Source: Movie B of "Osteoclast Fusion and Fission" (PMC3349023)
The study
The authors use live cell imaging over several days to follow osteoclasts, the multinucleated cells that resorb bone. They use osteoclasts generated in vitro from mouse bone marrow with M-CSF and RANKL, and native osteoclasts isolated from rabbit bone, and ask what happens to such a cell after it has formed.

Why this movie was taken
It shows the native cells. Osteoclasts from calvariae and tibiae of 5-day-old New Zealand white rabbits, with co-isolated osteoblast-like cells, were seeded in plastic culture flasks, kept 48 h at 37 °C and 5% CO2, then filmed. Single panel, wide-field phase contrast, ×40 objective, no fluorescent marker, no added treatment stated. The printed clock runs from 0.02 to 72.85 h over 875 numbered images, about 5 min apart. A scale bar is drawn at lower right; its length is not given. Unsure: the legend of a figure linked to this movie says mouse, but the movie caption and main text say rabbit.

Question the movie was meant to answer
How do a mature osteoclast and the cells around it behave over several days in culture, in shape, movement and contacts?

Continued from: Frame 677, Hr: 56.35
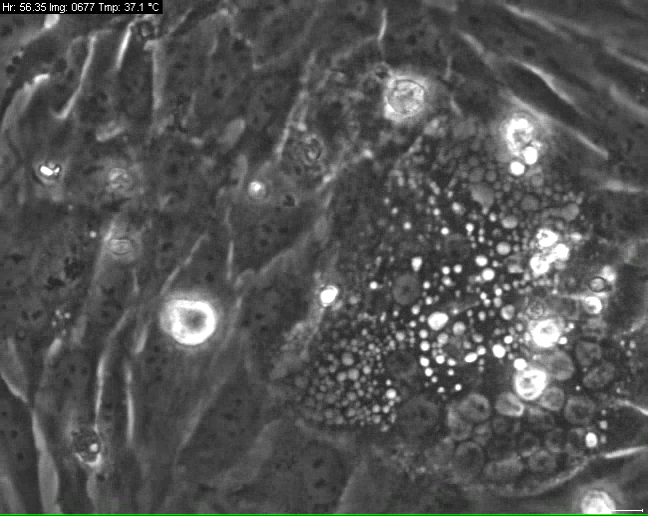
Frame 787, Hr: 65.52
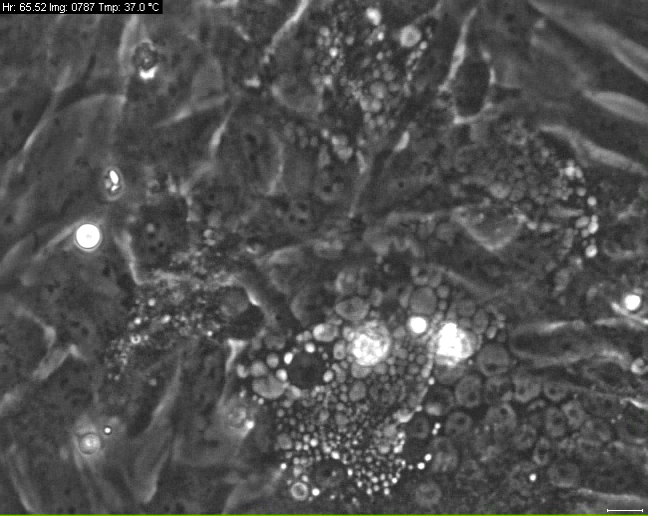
The osteoclast empties most of its vacuoles, then rebuilds them quickly. Dense foam is still present at 59.2 h; by 61.02 h it has thinned to a small upper cluster and a lower band, and by 64.7 h only scattered vesicles and faint patches remain. From 65.0 h vacuoles multiply, and within about half an hour the main mass holds packed foam with larger vacuoles at its edge. Reversible swelling of the endosome-lysosome system therefore still works after two and a half days.

A vacuolated patch near the upper flank lies apart from the main mass at 65.52 h, with smooth, ridged cytoplasm between them. Division into two osteoclasts would look like this, but so would local clearance or spindle cells lying over one continuous cell; no separating bridge or cut is visible. Two further patches, above and beside the main mass, may be parts of it or vacuolating neighbours.

About twenty-five clear-outlined nuclei stay packed together at 62.7 h, close to the twenty-eight or so at the start, so neither collapse nor a lasting large gain or loss of nuclei is evident. Two granular refractile cells or remains move back onto the main mass between 62.35 and 65.52 h, without visible fusion.

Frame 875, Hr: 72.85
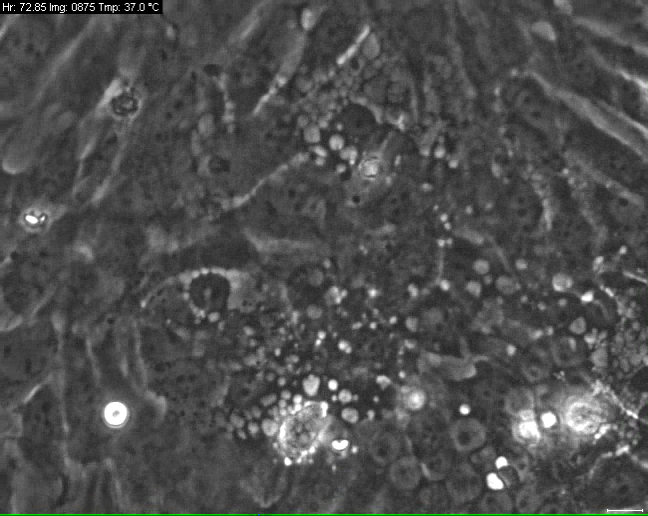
The osteoclast goes through its most extensive vacuolation yet, then largely reverses it. Foam expands from the main mass by 66.7 h and by 68.0 h forms a packed sheet reaching the upper flank. Vacuoles thus fill the gap that had suggested possible fission, which now looks more like local clearance within continuous cytoplasm. A smooth lobe spreads from the lower margin at 66.7 h, then shrinks as vacuoles occupy that ground. Large vacuoles among small ones again suggest swelling and fusion. Thinning begins by 70.35 h, and by 71.7 h mostly scattered vesicles remain, probably through shrinkage or discharge.

The upper patch coarsens while the main mass clears, around up to three dark, nucleus-like bodies at 70.35–71.35 h. It may be a second vacuolated multinucleated cell, or a part of this osteoclast: its vacuoles run close to the main foam near 70.5 h, and no break between them is seen to form.

The refractile bodies meet and part again, favouring surface attachment. Fewer nuclei are distinct, partly through drift and focus, but those remaining keep clear outlines. The osteoclast therefore probably ends alive, though its margin is hard to trace among spindle cells.

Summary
An osteoclast holds on through a dynamic actin-rich edge, carries many nuclei in one cytoplasm, and continually takes up and releases membrane and fluid. At 0.02 h this one was broad and flat, with nearly thirty nuclei. Its margin retracted and re-spread several times in the first 7.4 h, and its nuclei shifted off-centre by 9.19 h. Skirt vacuoles appeared suddenly at 18.0–18.35 h and cleared by about 20 h; bursts then peaked near 27.3, 31.0, 34.8 and 38.8 h, some four hours apart, after which vacuolation rose and fell without clearing until about 64.7 h. It returned strongly by 68 h and cleared again by 71.7 h. Spindle-shaped neighbours crowded in, and the osteoclast spread around or beneath them: at 42.0–42.35 h, and at 45.2–47.35 h, when a spindle process crossed its nuclear end and withdrew. That second episode resembles fusion, but the nuclei did not increase. The cell probably ended alive, with some clear nuclei at 72.85 h.

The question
Partly. The movie shows clearly that a mature osteoclast keeps changing for days: its margin retracts and re-spreads (2.0–5.2 h), its nuclei move, and vacuoles come and go (18.35, 20, 27.3, 31.0, 68.0, 71.7 h). It travels little, though field drift limits that judgement. Fusion with another osteoclast is not established: at 46.69 h two clefts face each other and close by 47.35 h, but about twenty clear nuclei are visible before and after, and about twenty-five at 62.7 h. Fission is not established either, as the gap at 65.52 h refilled by 68.0 h; the upper vacuolated patch remains of uncertain origin. Spindle cells change from passing contacts to a crowded cover, and neighbours divide (25.7–26.0 and 48.0–48.2 h). Rounded cells repeatedly touch the osteoclast without visible fusion, and some leave (31.2 h). One cell cannot show how typical this is.

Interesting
First, vacuolation recurs and reverses, sometimes within an hour, with peaks about 3.7–4 h apart between 27 and 39 h. Recurrence is certain; the cause is not. It could be pulsed macropinocytosis, endosome-lysosome swelling or stress from culture or imaging. Fluorescent dextran with a lysosomal dye, an inhibitor of PIKfyve or the V-ATPase, and lower light exposure would separate these.

Second, the osteoclast appears to pass under or around spindle cells, one of which rounds up at 42.35 h; a granular body, probably another, appears as the cleft closes at 47.35 h. Osteoblasts retract on contact with osteoclasts through semaphorin 4D and plexin-B1 (PMC5482063), which could contribute; mechanical undercutting is an alternative. I have moderate confidence in the overlap and little in the signal. Different membrane labels for each cell type with confocal sections would show who lies on top and whether cytoplasm ever mixes; blocking plexin-B1 would test the signal.

Third, refractile cells or remains gather beside the nuclei, then separate toward the margin at 55.5–56.2 h. Surface attachment with transport seems likelier than engulfment, with moderate confidence. Confocal sections with membrane and pH-sensitive labels would show whether they are inside, and viability dyes whether they are alive.

